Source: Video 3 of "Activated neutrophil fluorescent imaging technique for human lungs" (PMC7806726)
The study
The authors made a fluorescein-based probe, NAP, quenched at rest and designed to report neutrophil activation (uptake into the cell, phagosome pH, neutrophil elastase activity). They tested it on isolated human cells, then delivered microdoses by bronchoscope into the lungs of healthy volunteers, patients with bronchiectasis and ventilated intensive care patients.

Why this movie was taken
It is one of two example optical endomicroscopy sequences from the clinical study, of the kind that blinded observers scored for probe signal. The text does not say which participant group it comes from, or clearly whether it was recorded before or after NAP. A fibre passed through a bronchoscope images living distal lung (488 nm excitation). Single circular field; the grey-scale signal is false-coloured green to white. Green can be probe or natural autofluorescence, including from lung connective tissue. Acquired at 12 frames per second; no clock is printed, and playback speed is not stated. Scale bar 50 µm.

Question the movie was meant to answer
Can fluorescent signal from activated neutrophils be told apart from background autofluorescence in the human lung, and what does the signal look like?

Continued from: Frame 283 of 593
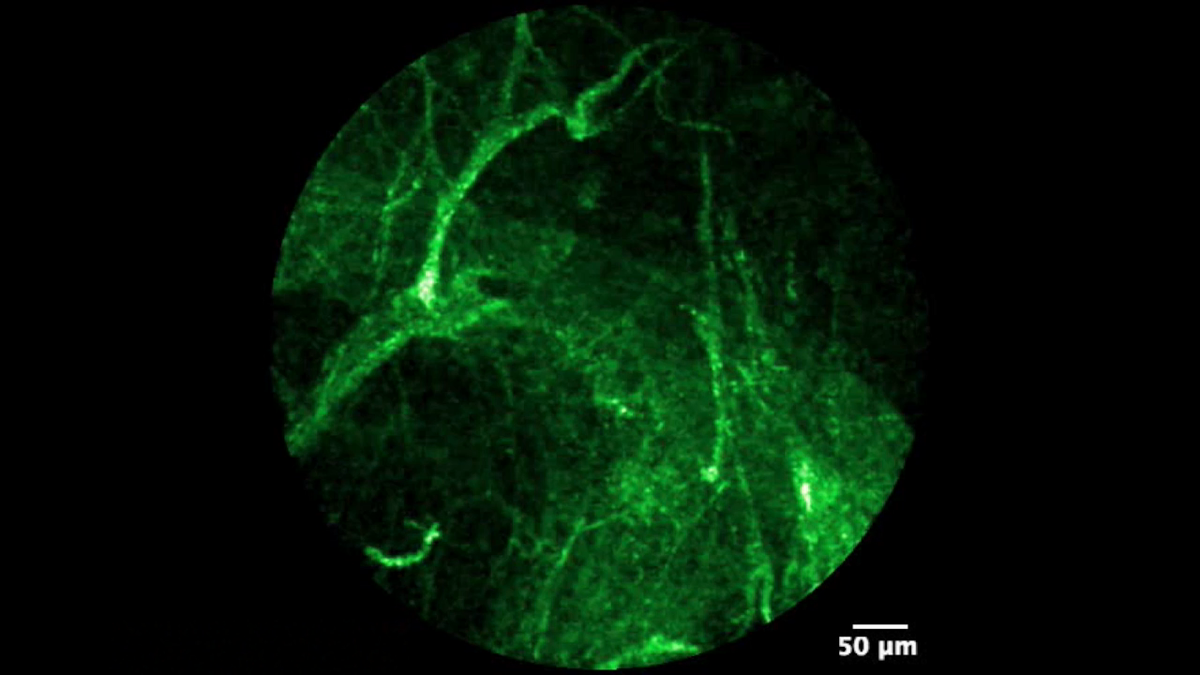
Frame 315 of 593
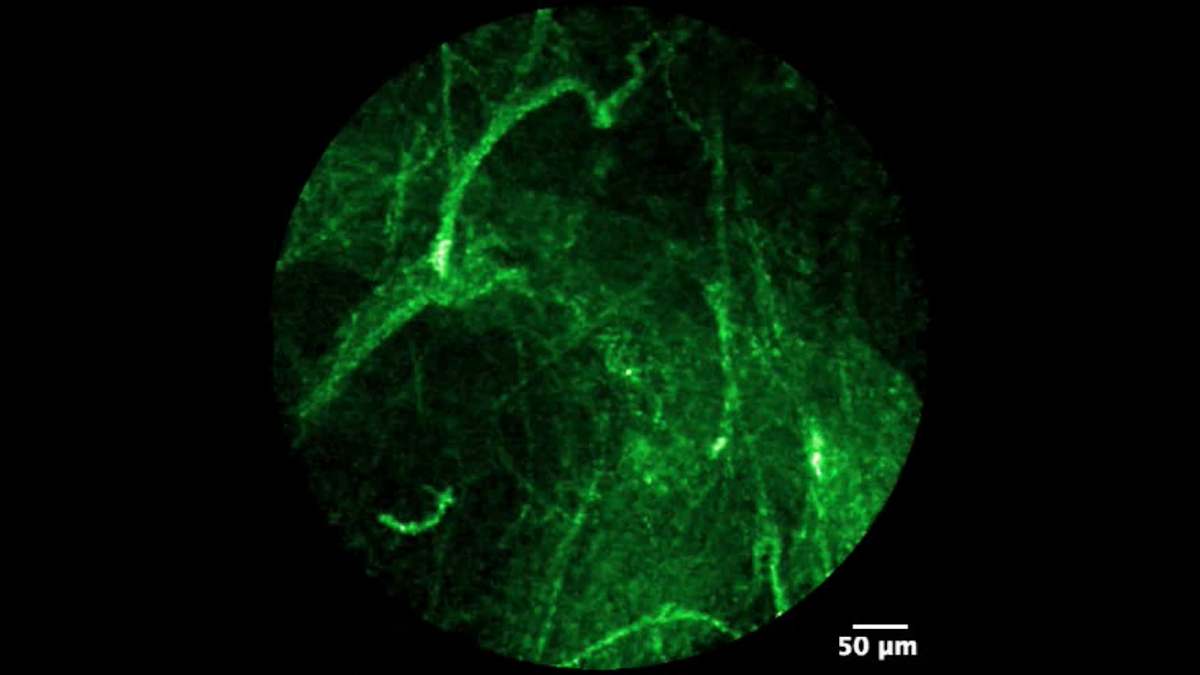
The lung scaffold crept only about 10 µm for roughly one second, then slid another 20-25 µm in the last 0.4 second or so. Rest followed by a quick pull again suggests breathing, a heartbeat or probe pressure. The strand's foot travelled about 30 µm but the Y junction only about 20 µm, bringing them slightly closer, and the thin arm beyond the strand's kink crumpled into a zigzag. Slack fibre would do this, though tilt could add to it.

Tilt or a new depth is likely too, because a faint oblique fibre now crosses the hollow and an arched band comes into view at the far edge, perhaps another air-space rim.

The curled cord moved about 30 µm with its shape intact, so it is probably held by the tissue; adherent mucus is still possible, but free-floating material fits poorly. The elongated bright patch in the sheet now runs on into a fine fibre, favouring scaffold there. A point about 7 µm wide is neutrophil-sized but flickered and moved with its surroundings, so it gives no evidence of activation.

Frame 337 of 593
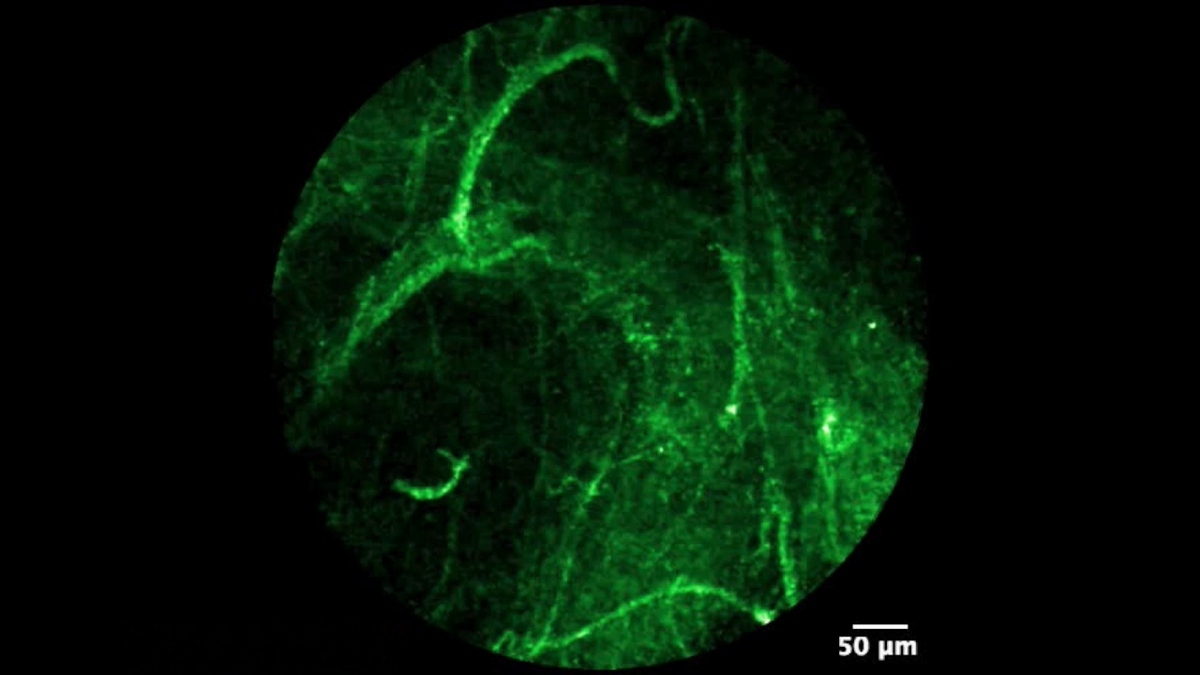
The lung scaffold moves mostly as one piece, while one compressed fibre opens out. Over about 0.9 second the strand's foot, the curled cord and the compact knob each moved roughly 30-35 µm, mostly in the first half-second before slowing, as expected if a brief pull from breathing or the probe eased.

Within the first quarter-second, the strand's kink and the crumpled arm beyond it opened into a smooth loop, which then kept roughly that shape. This shows a slack, flexible fibre; elastic recoil or pulling by its moving neighbours could each open it, and tilt could contribute.

The arched band now converges with the long fine fibre, and its other end has a bright knob near the hairpin fibre. This knob was bright as it entered view, and another bright spot where strands meet favours fibre overlap or attachment, without excluding cells.

The foot's cap dimmed again, while a new point about 6 µm wide came and went at the sheet's margin, moving with the tissue. It is neutrophil-sized, but its flicker is no evidence of activation.

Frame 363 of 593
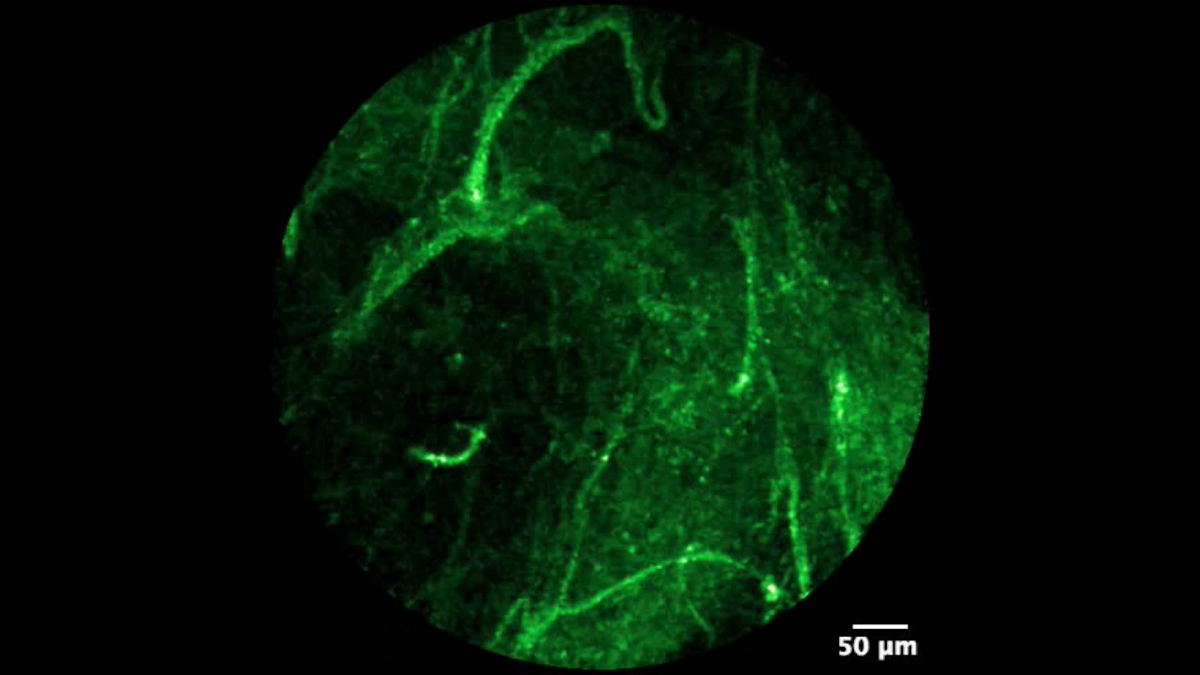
The lung scaffold held nearly still for about 0.6 second, then slid about 30-35 µm in the last half-second, another rest-and-pull pattern that suggests breathing, a heartbeat or probe pressure. The strand's foot, curled cord and compact knob travelled together, so the cord still looks anchored.

The thin arm's loop narrowed as the rest ended, then drew into a tight hairpin as its thick base moved away while its bend stayed almost in place. The bend is probably held by other tissue or pressed against the fibre tip, though tilt could contribute. Passive bending by neighbouring movement would explain the loop's earlier opening as well as recoil does.

Faint, dark-outlined rings roughly 40-60 µm across came and went in the sheet beside the hairpin. They are too large for neutrophils or typical macrophages, so they are probably bubbles or droplets in a fluid film between tissue and fibre tip.

A faint spot roughly 10 µm wide appeared in the hollow above the cord near the end. It could be a loose neutrophil, macrophage or debris, or deeper tissue coming into focus; its sudden appearance during the slide does not show activation. The point at the sheet's margin vanished within about a third of a second.

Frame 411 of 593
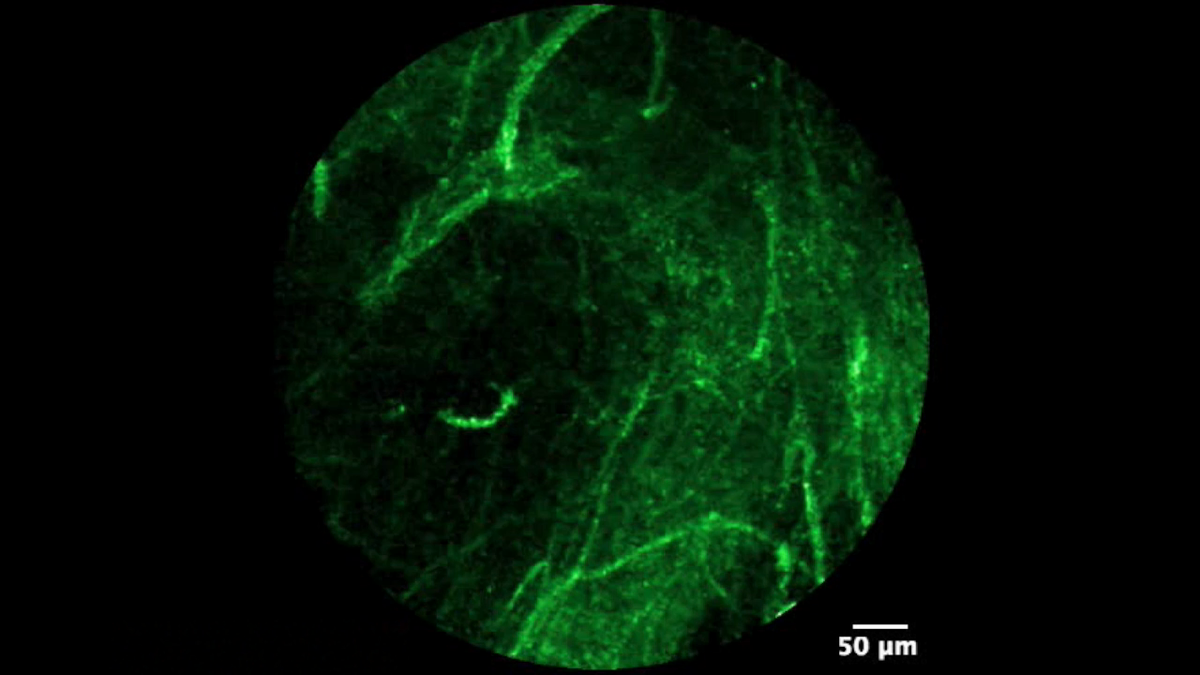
The lung scaffold keeps its rest-and-pull rhythm: most of this slide came within about 0.7 second, followed by roughly one second of near-rest and a smaller shift at the end. The strand's foot and the curled cord moved about 40 µm, but the knob on the other fibre only about 32 µm, so the tissue still stretches or tilts unevenly.

The thin arm's tip moved only about 10 µm as the strand beside it slid, which supports a held tip. Its hairpin limbs pressed together into one line, and later only a small bright hook remained, probably a fold seen edge-on.

A body about 10-15 µm long, at times two-lobed, crossed the hollow to lie beside the cord while the scaffold rested. It travelled nearly 60 µm in about 1.3 seconds, in two quick steps and against the tissue's earlier slide, so it is probably loose and pushed about by fluid; this is far too fast to crawl. It is probably the spot seen earlier above the cord, though that one nearly faded in between. It could be a neutrophil, macrophage or debris.

The compact knob brightened, then dimmed and lengthened as the tissue shifted, again favouring focus or tilt over activation.

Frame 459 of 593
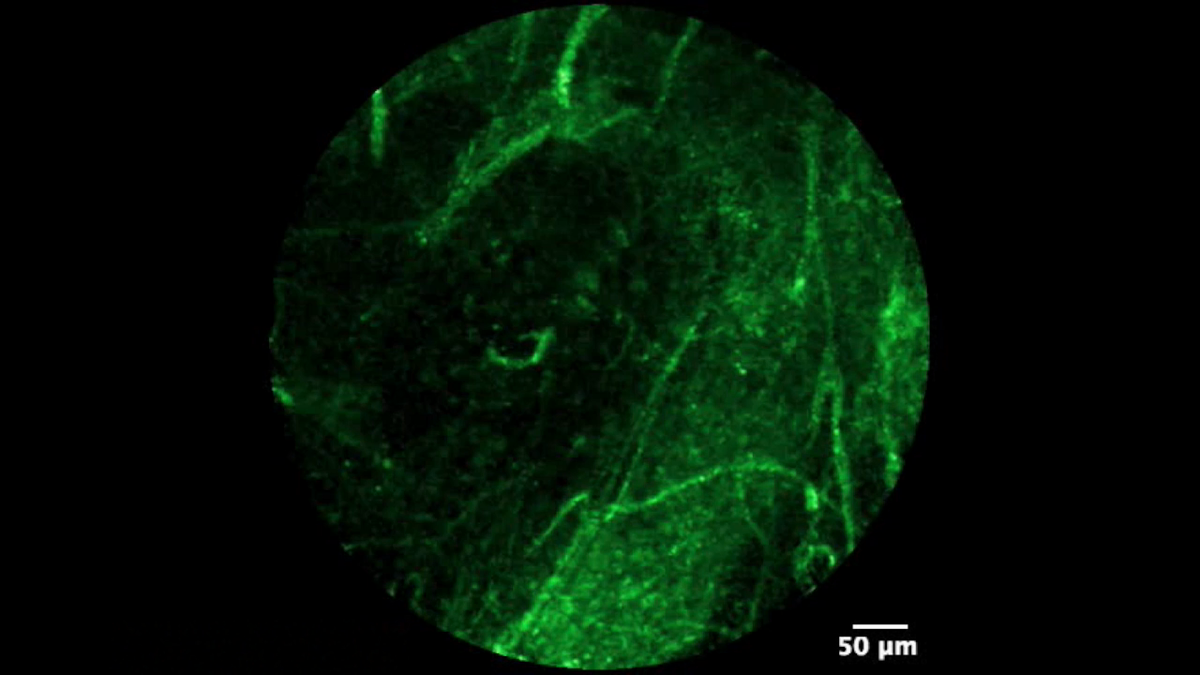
The lung scaffold repeats its pull-and-rest rhythm: a slide of about 0.6 second, one second of near-rest, then another quick slide. This pull came about two seconds after the one before, a pace of roughly 30 per minute, which would suit rapid or assisted breathing better than a heartbeat. Over the interval the strand's foot moved about 75 µm, the curled cord nearly 70 µm, the compact knob just over 60 µm and the arched band's bright end just under 60 µm, so the network deforms as breathing or probe pressure probably drags it. The thin arm lost its hook and straightened while its tip moved only about 10-15 µm, as a held, slack fibre would if its fold were drawn out.

During the rest, small points appeared in the dark hollow around the cord, followed by blurred patches roughly 10-20 µm across. They did not keep a fixed pattern, so they are probably loose neutrophils, macrophages or debris in air-space fluid, although deeper tissue coming into focus fits too. Their size suits cells, but brief, shifting signal does not show activation.

The bright streak at the field edge proves to be a curl about 35 µm across, probably another coiled fibre.

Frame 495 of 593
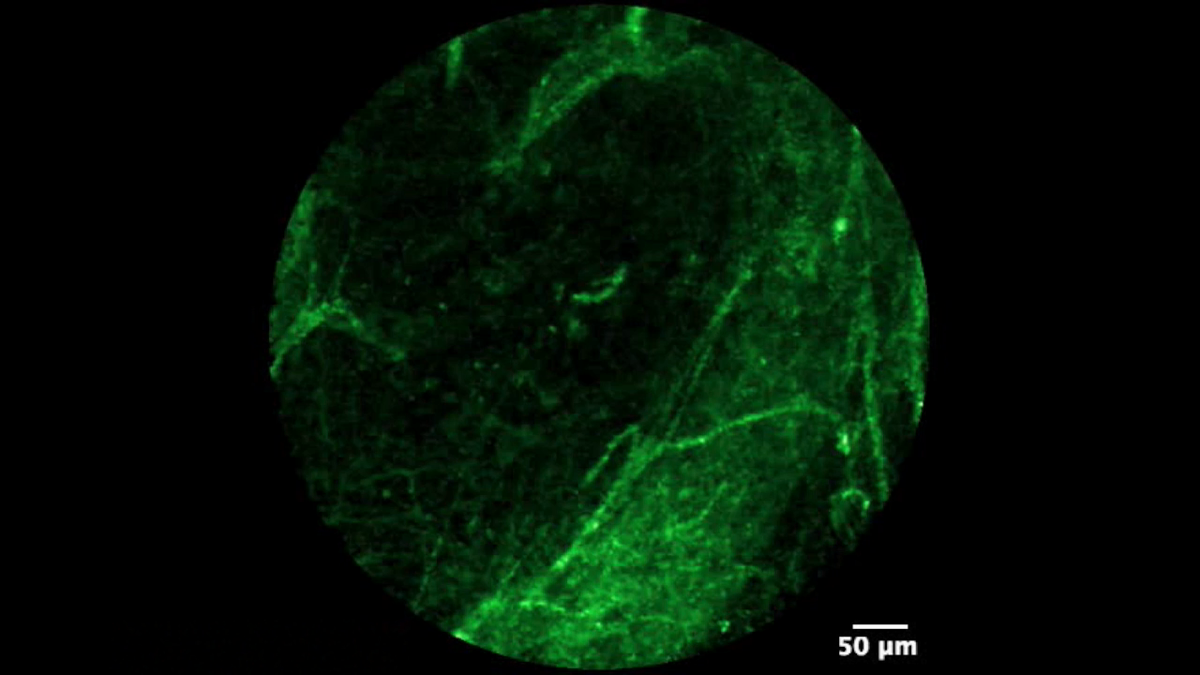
The lung scaffold makes its longest pull of the recent cycles: most travel comes in the first 0.7 second, followed by near-rest and a small renewed shift at the end. The curled cord moved roughly 85 µm, the compact knob about 65 µm and the arched band's bright end about 60 µm. That gradient packs the network toward the slower side, probably by folding or tilting under breathing or probe pressure.

The slide brings in a branched junction, with two thick arms and finer fibres, beyond the hollow. It is probably where air-space rims meet, which would suit a hollow framed by elastic fibres.

The cord thinned, dimmed and flattened, while the arched band's end broke into points within about 0.7 second; both favour refocusing or tilt. Under the cord, one blurred patch roughly 10-15 µm wide kept its identity while it drifted about 35 µm in 0.8 second, from one side of the cord to the other and against the scaffold's motion. That fits a loose neutrophil, macrophage or debris in fluid, although a layer at another depth could mimic it. Activation remains unproven.

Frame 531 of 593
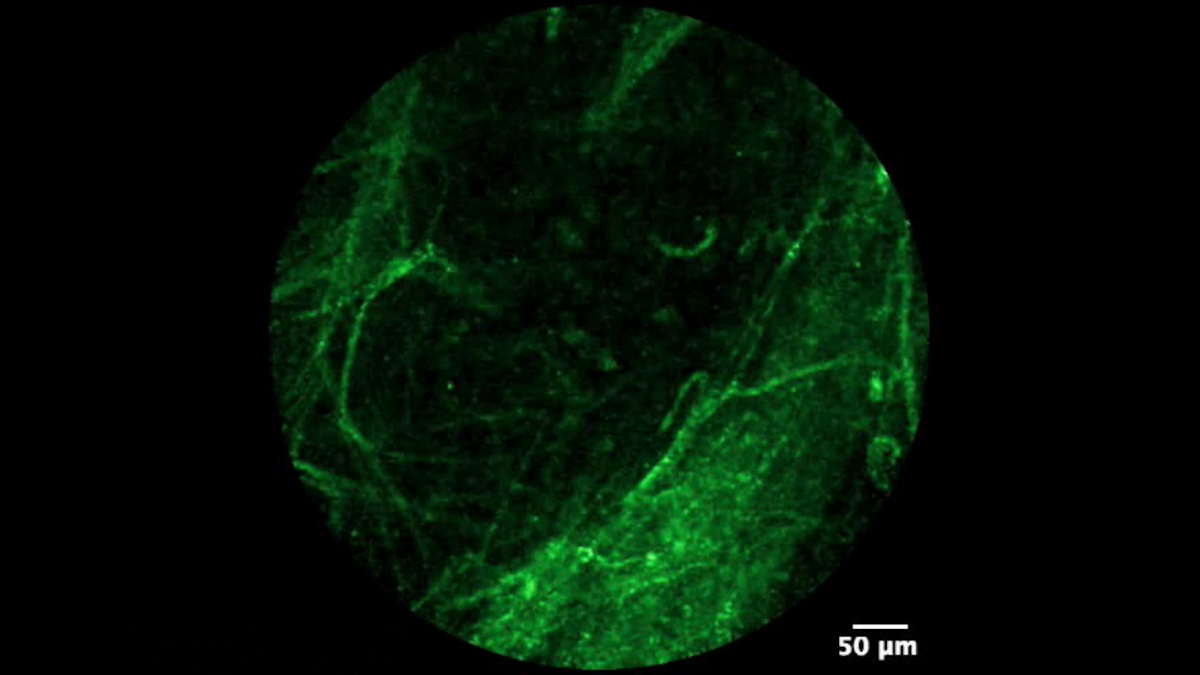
The lung scaffold slides again on the same gradient, and the pull exposes more of the frame around an air space. The branched junction beyond the hollow and the curled cord each moved roughly 95 µm, but the arched band's bright end nearer 60 µm. The fastest quarter-second came in the middle of the interval, followed by slow creep. Recent pulls have come 1.8-2.4 seconds apart, so breathing still fits best, with probe pressure setting the direction.

One arm of the junction proves to be a curved fibre about 200 µm long, with straighter fibres fanning out behind and crossing at its far end. It is probably an elastic rim of an alveolus or duct opening, though tilt could exaggerate its curve.

The cord regained its crescent shape, so its earlier flattening was reversible, as refocusing or tilt would be. The blurred patch beneath it, which had been drifting against the scaffold, lagged at first (about 22 µm to the cord's 39 µm) and then rode with it at the same pace. A cell that settles or catches on tissue would do this, as would a deeper layer dragged late.

In the sheet, a spot roughly 10-15 µm wide brightened and dimmed at the end of a beaded fibre. It could be a neutrophil or a fibre fold; flicker does not show activation.

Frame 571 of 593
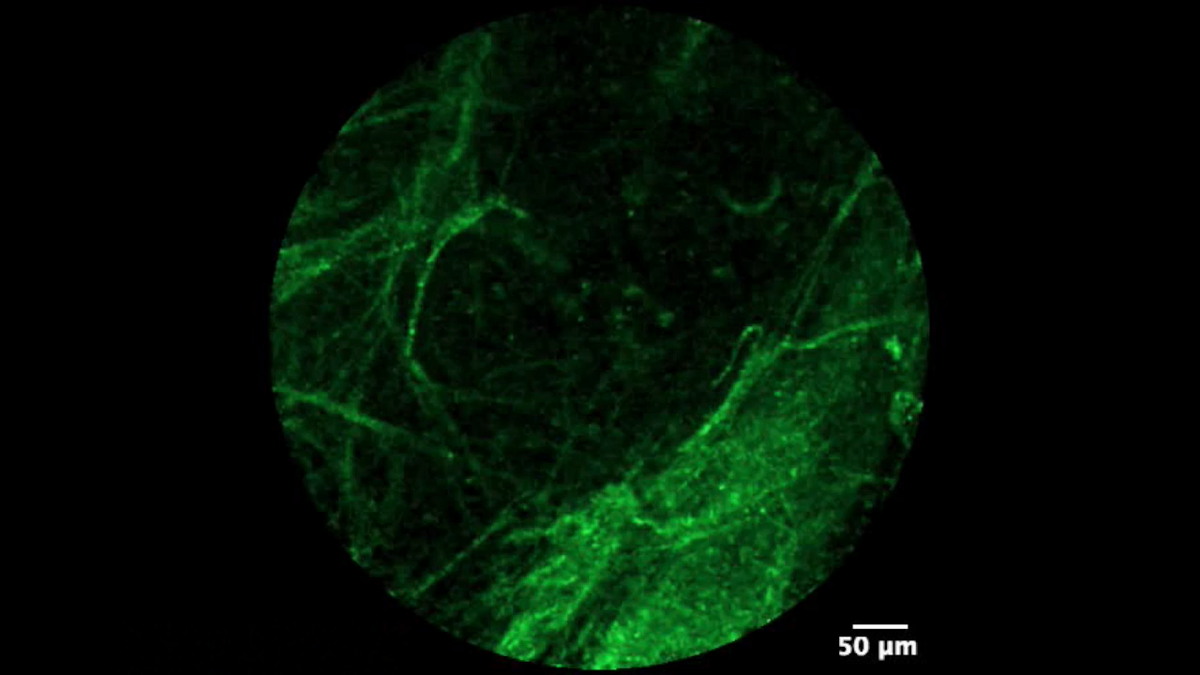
The lung scaffold rests for about half a second, then slides for nearly one, in two quick pulls about half a second apart, before slowing. A breath carrying a fast heartbeat could give that double pull, though this is a guess. The branched junction moved about 75 µm, the curled cord about 70 µm and the curl near the opposite edge about 50 µm, repeating the gradient.

At least three blurred patches in the hollow, each roughly 10-20 µm across, kept nearly the same spacing as they travelled about 65-70 µm with the surrounding tissue. They are probably cells held on a wall or in mucus, or deeper tissue. One had drifted against the scaffold earlier, so material here can probably move freely and then lodge.

In the sheet, dark furrows now part the strands near its margin, probably as tissue folds or spreads. The spot at the end of the beaded fibre faded within about 0.2 second. Compact points then flashed elsewhere, brightest at the fibre's opposite, kinked end and briefly as a two-lobed point in the hazy sheet, but no single one persisted. That favours fibre folds tilting through focus; attached neutrophils are possible, but activation remains unproven.

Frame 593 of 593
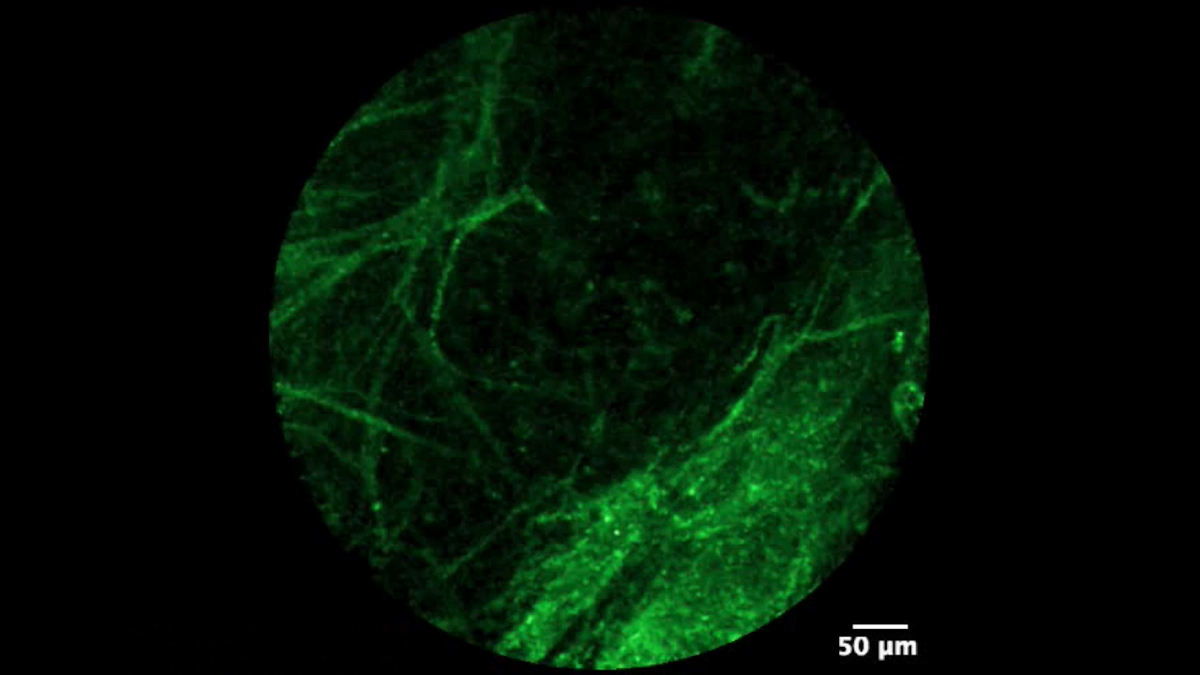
The lung scaffold keeps creeping in the same direction for this last 0.9 second, in two faint surges. The curved rim moved about 25 µm and the hairpin about 20 µm, but the curl near the edge only about 8 µm, so the tissue still deforms under breathing or probe pressure. In the sheet, the kinked fibre bent into a step and blurred, while the dark furrow beside it widened, probably as a fold opened.

The cord lost its crescent shape and became a faint, branched line, with a granular thread trailing toward the long fibre. If the thread is a real connection, it explains why the cord always travelled with the scaffold, making mucus less likely.

Points about 5-6 µm wide brightened in the sheet and along a fine fibre within the last half-second; cells or refocused fibres fit. The movie therefore ends with scaffold-like signal predominating and cell-sized candidates, but no demonstrated neutrophil activation.

